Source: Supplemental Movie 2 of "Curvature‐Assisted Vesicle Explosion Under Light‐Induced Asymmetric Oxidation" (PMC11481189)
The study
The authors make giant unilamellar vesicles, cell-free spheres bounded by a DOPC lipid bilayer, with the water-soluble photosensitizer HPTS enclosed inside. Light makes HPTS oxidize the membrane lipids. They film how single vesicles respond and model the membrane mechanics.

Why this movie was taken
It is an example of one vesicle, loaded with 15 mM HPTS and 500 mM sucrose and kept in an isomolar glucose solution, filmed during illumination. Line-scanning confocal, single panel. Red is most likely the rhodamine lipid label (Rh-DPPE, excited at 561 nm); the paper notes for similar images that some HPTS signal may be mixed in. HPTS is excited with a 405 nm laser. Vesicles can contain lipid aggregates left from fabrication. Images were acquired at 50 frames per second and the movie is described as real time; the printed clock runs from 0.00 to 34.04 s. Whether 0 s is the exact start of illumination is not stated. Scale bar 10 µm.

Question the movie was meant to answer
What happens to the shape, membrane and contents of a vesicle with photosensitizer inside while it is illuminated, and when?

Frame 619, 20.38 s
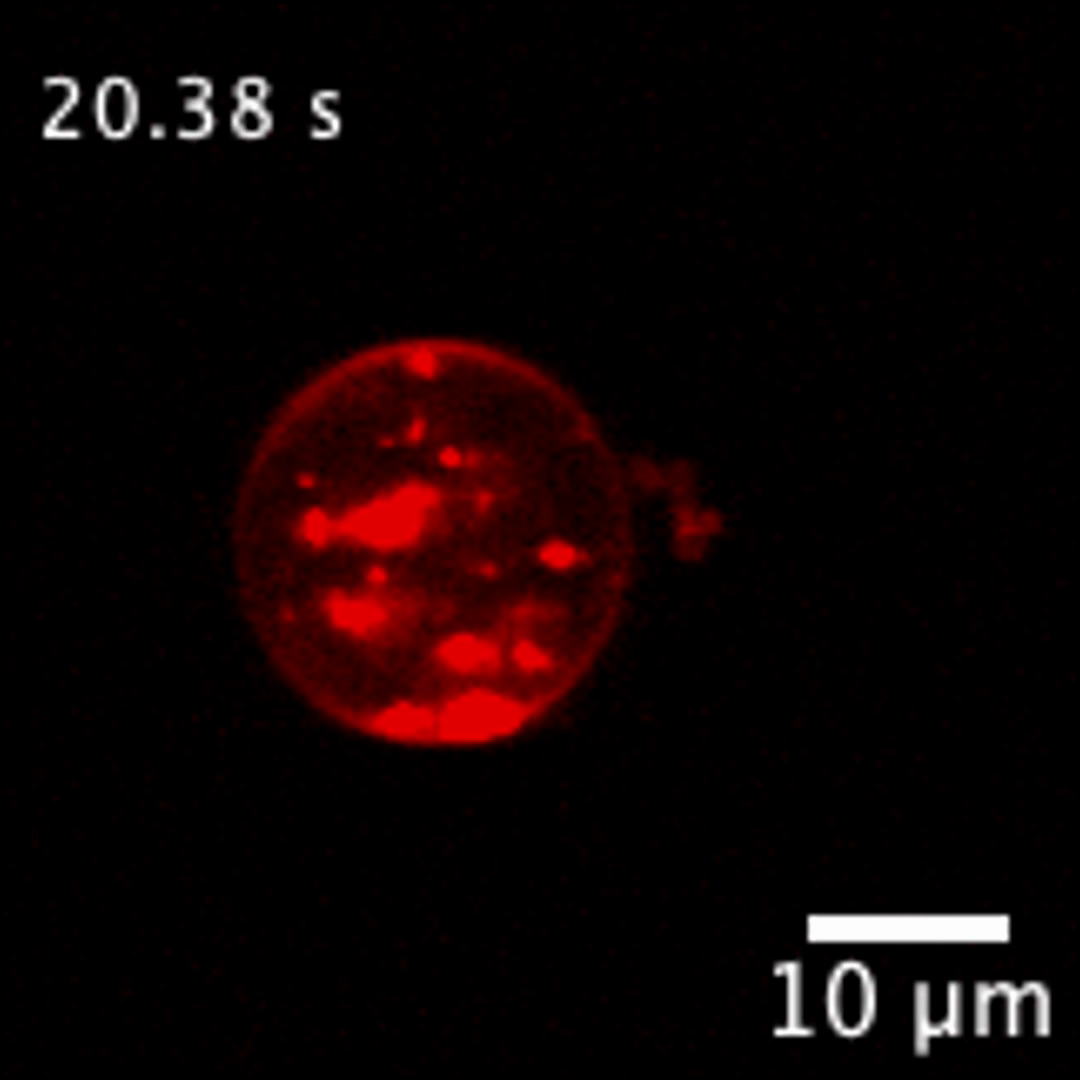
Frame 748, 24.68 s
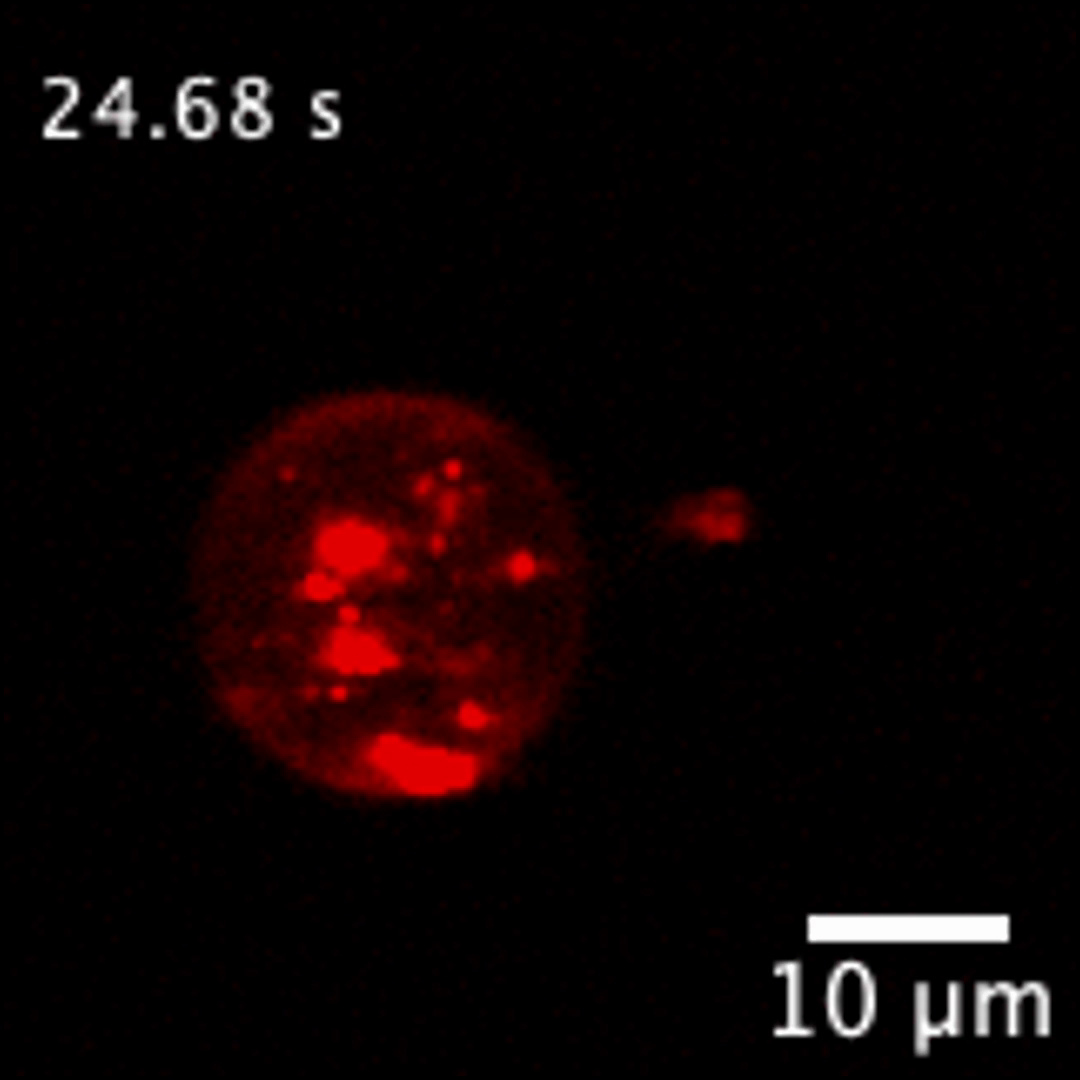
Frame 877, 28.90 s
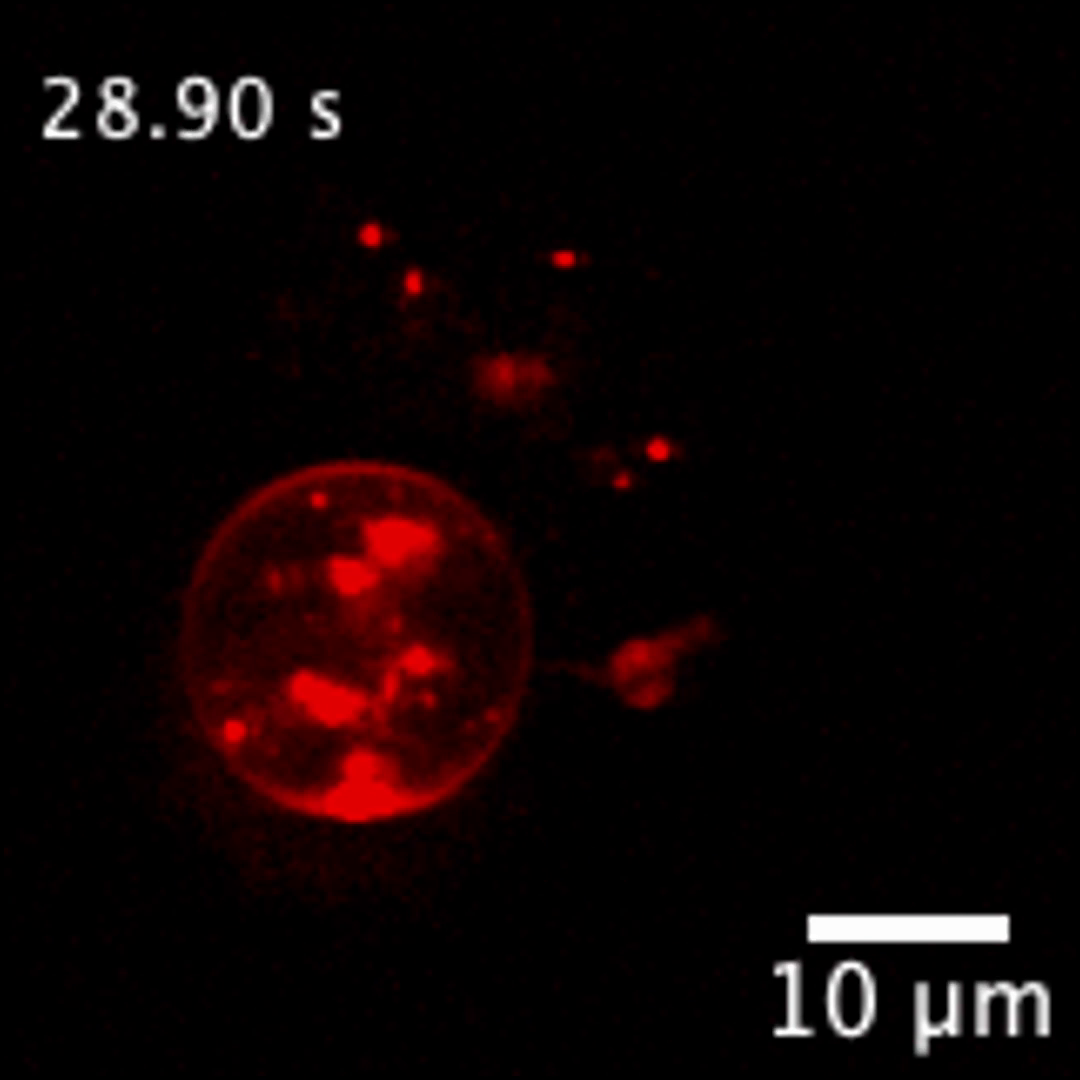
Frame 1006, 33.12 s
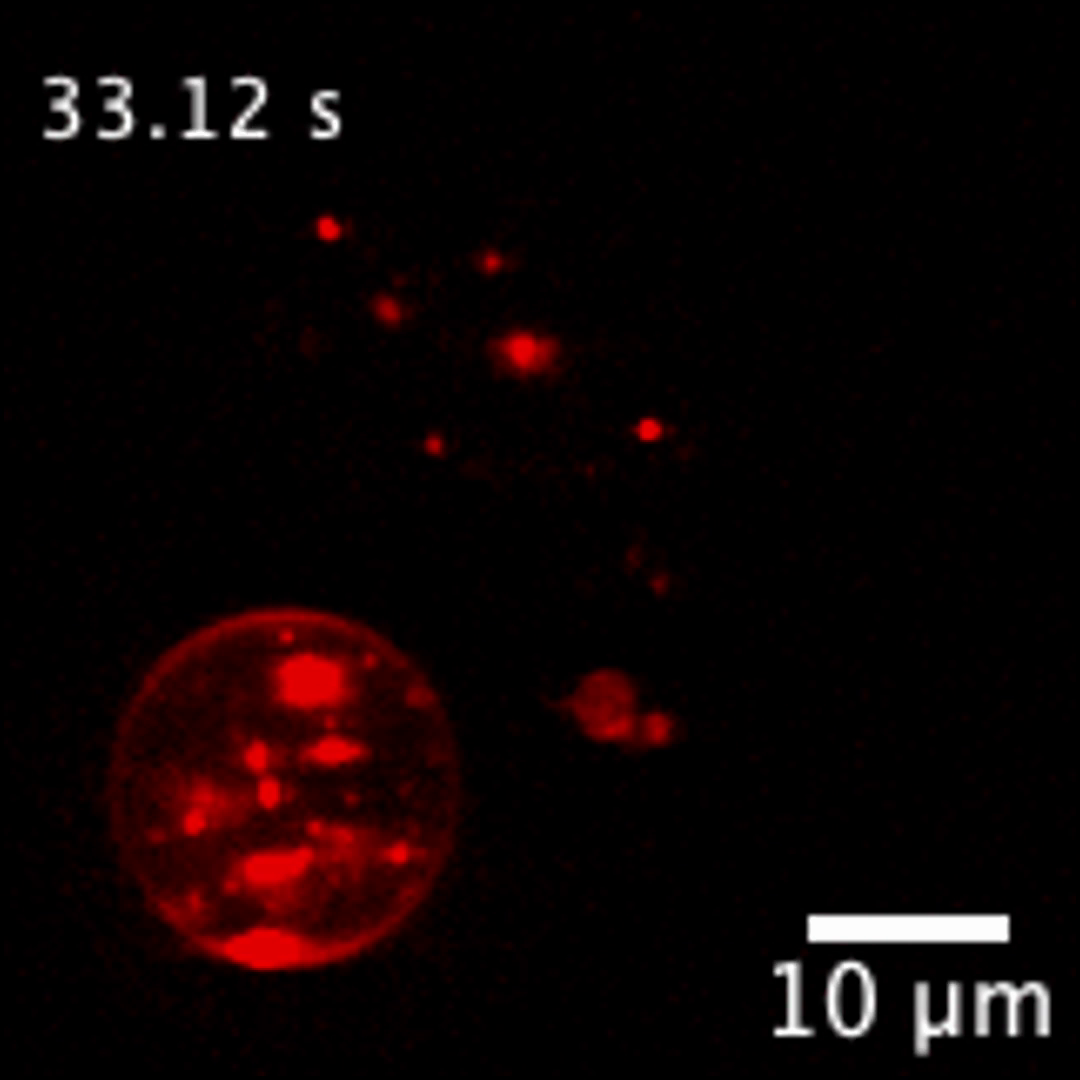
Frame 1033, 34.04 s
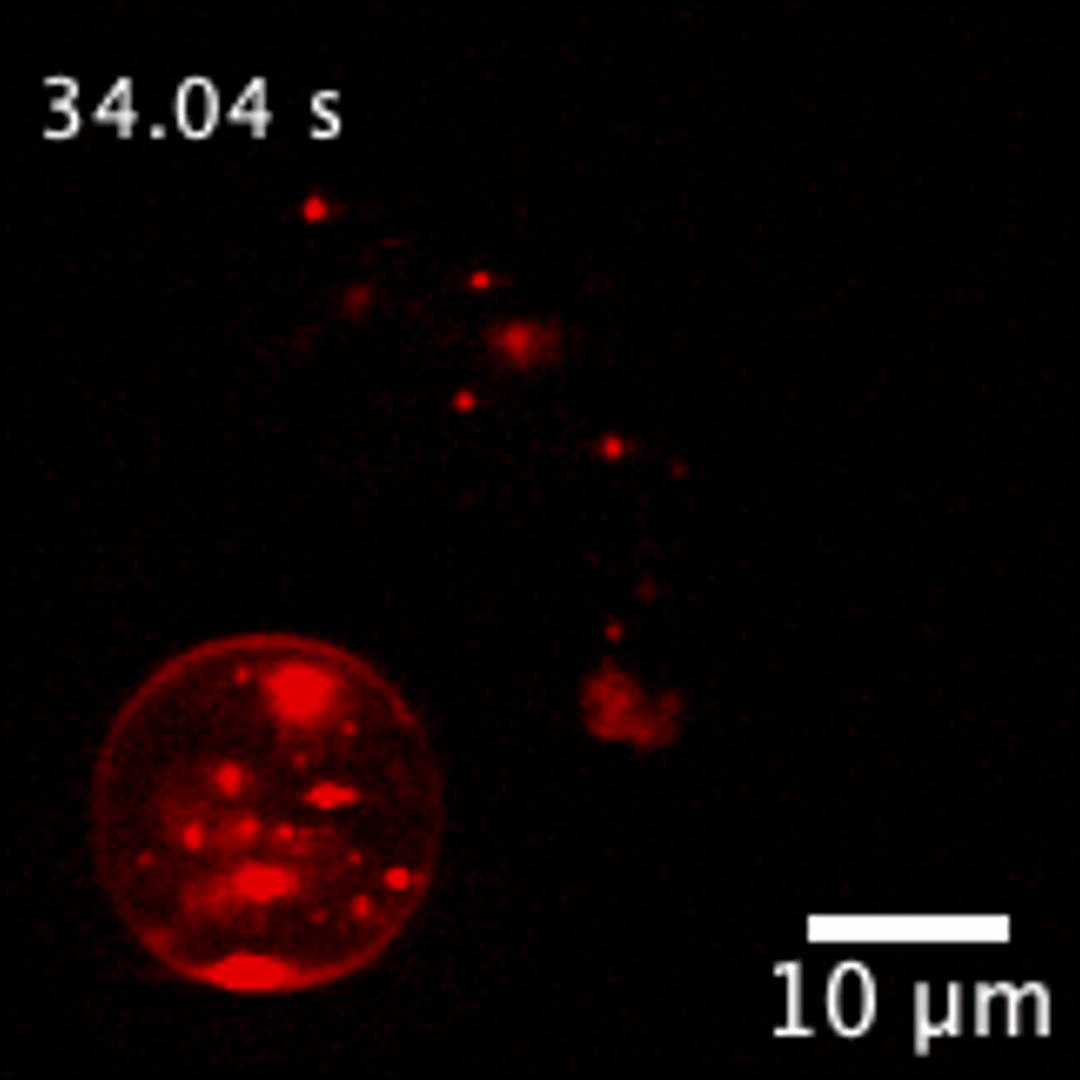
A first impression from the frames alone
The vesicle loses far more area and volume than relaxation of one tense pore can explain. Frames: the in-focus diameter falls from about 20 to 17.6 µm and stays there for about 6 s, implying roughly 20% less area and 30% less volume. Known: a bilayer stores only a few percent of elastic stretch, so relaxation through a pore should stop after a small volume loss. A larger loss needs somewhere for area to go while the pore is open. Inference: lipid may be shed at the pore edge, leave as sheets or multilayers, or collapse into folds or tubules outside the section. The visible bud holds only about 3% of the area. An oxidized pore edge that sheds lipid would be the most novel case.

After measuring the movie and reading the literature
Oxidized vesicle reseals as a smaller sphere
In one filmed vesicle, a brief light-induced tear resealed to leave a sphere about 11% narrower, which if truly spherical means about 21% less membrane and 30% less volume, more than elastic recoil can explain, although where the missing membrane went cannot be seen.

The vesicle comes back smaller: 1 event in 1 vesicle. No z-stack exists, so the loss of area is inferred from one plane, and the fate of the membrane was not established.

What is seen: edge fits give 20.3 x 20.0 µm before the pore and 18.05 x 17.7 µm from frame 857 to the end, steady for about 6 s. If both are spheres, area falls 21% and volume 30%. The change falls between frames 777 and 801, in blurred frames, as debris first appears outside.

Focus is the main danger. Earlier spells of defocus gave a false diameter of about 18.5 µm, but with a rim two to three times blurrier, and the size recovered. At frames 861-889 the rim is as sharp as in the best earlier frames in all nine sectors measured; one sector is softer later, and the last frames before the pore were softer too. An off-equator cut is unlikely, not excluded. Movie 1 (no pore) shows no step; Movie 3 holds its size until it collapses. Neither contains a resealing pore.

The authors take about 4% as rupture strain, so recoil leaves about 17% of the area unexplained. That part of the first reader's reasoning holds if the vesicle is spherical. Two possible sinks appear with the pore: debris at upper right, and a blurred body at lower left. Neither is proven. Body signal was falling before the pore, the debris may be old aggregates, and a daughter just large enough fits the blurred body worse than a larger disc. Mild lower-left asymmetry occurs in some earlier defocused frames. Rim signal shows no clear rise, which argues only weakly against hidden folds. Shedding at an oxidized pore edge is possible and untested.

In the text read, the paper gives no size after a transient pore and plots radius only for explosions. Its Figure 2D, another vesicle, shrinks about 10% in diameter within 120 ms, by eye. So the effect is visible in print but apparently unremarked; supplement figures were not viewed.

The nearest paper opened describes partial bursting of charged vesicles after electric pulses, closing to a smaller vesicle with tubes at the former pore (PMC8188222). Left as new is a measured case in photo-oxidized DOPC. Best reading: a partial burst, about 60% likely, a new case of a known kind. Fast z-stacks with unsaturated lipid signal would decide.

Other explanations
1. Off-equator section: about 8%. Against: sharp rim after, blurred rim in earlier defocus. Not excluded: 20x/0.5 objective, no z-stack.
2. Shape change in the unseen dimension (flattened before, or tall or two-lobed after): about 15%. For: the blurred lower-left body may be part of the mother. Against: a sharp rim all round at 861-889; a vesicle about to rupture should be tense and near-spherical (inference).
3. Membrane held on the sphere as folds or tubes: about 12%. Against: no clear rise in rim signal; not excluded, because a rise could be masked.
4. Elastic relaxation alone: under 3%, too small.
5. Area lost before the pore through the bud: under 2%; diameter was still about 20.1 µm at 697-737.
Routes inside the best explanation, not separable here: (a) shedding or curling at the pore edge, about 30%; for: debris at the pore, and rim curling and tubules in this paper's explosions; against: no bright rim or sheet seen. (b) a daughter or lobe leaving out of focus, about 20%; for: the body appears with the pore and its fitted centre moves about 8 µm while the mother moves about 10 µm; against: small-disc fits are worse, the fit drifts in radius (8.7 to about 11-12 µm), and it may be a neighbour. (c) other, about 10%.

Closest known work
PMC8188222 (opened, keyword passages) is nearest: charged vesicles after an electric pulse show 'partial bursting', closing to a smaller vesicle with the membrane round the pore turned into tubes. Same: a large pore, resealing as a smaller vesicle. Differs: electric pulse, POPC:POPG; bursting, partial or complete, was seen only in negatively charged vesicles; tubes were seen there, not here. What is left as new: one measured and one by-eye case in photo-oxidized DOPC (neutral lipid with a small amount of rhodamine-labelled lipid), with the size of the loss.
PMC11481189 (source, opened): explosions with shrinking radius, rim curling and tubules; the resealing case is not quantified in what I read.
PMC4197780 and PMC8323123 (search entries only, not opened): osmotic burst cycles; photosensitizer-made pores and division.
From memory, not found by search: lipid loss in electroporated DOPC vesicles and stepwise shrinkage through pore cascades. If right, they reduce the novelty further.

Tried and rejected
First segmentation gave no output, replaced by edge fits. Disc fits to the lower-left body do not fix its size (8.7 drifting to about 11-12 µm, offset from the mother shrinking), so I do not equate it with the missing area. The signal budget is not closed: saturated aggregates, one plane, body signal already falling before the pore. Rim signal cannot decide between loss and hidden folds. The early fall from 20.7 to 20.1 µm (17-129) occurs under a saturated interior and was not used. Searches for photo-oxidation precedents found no direct match.

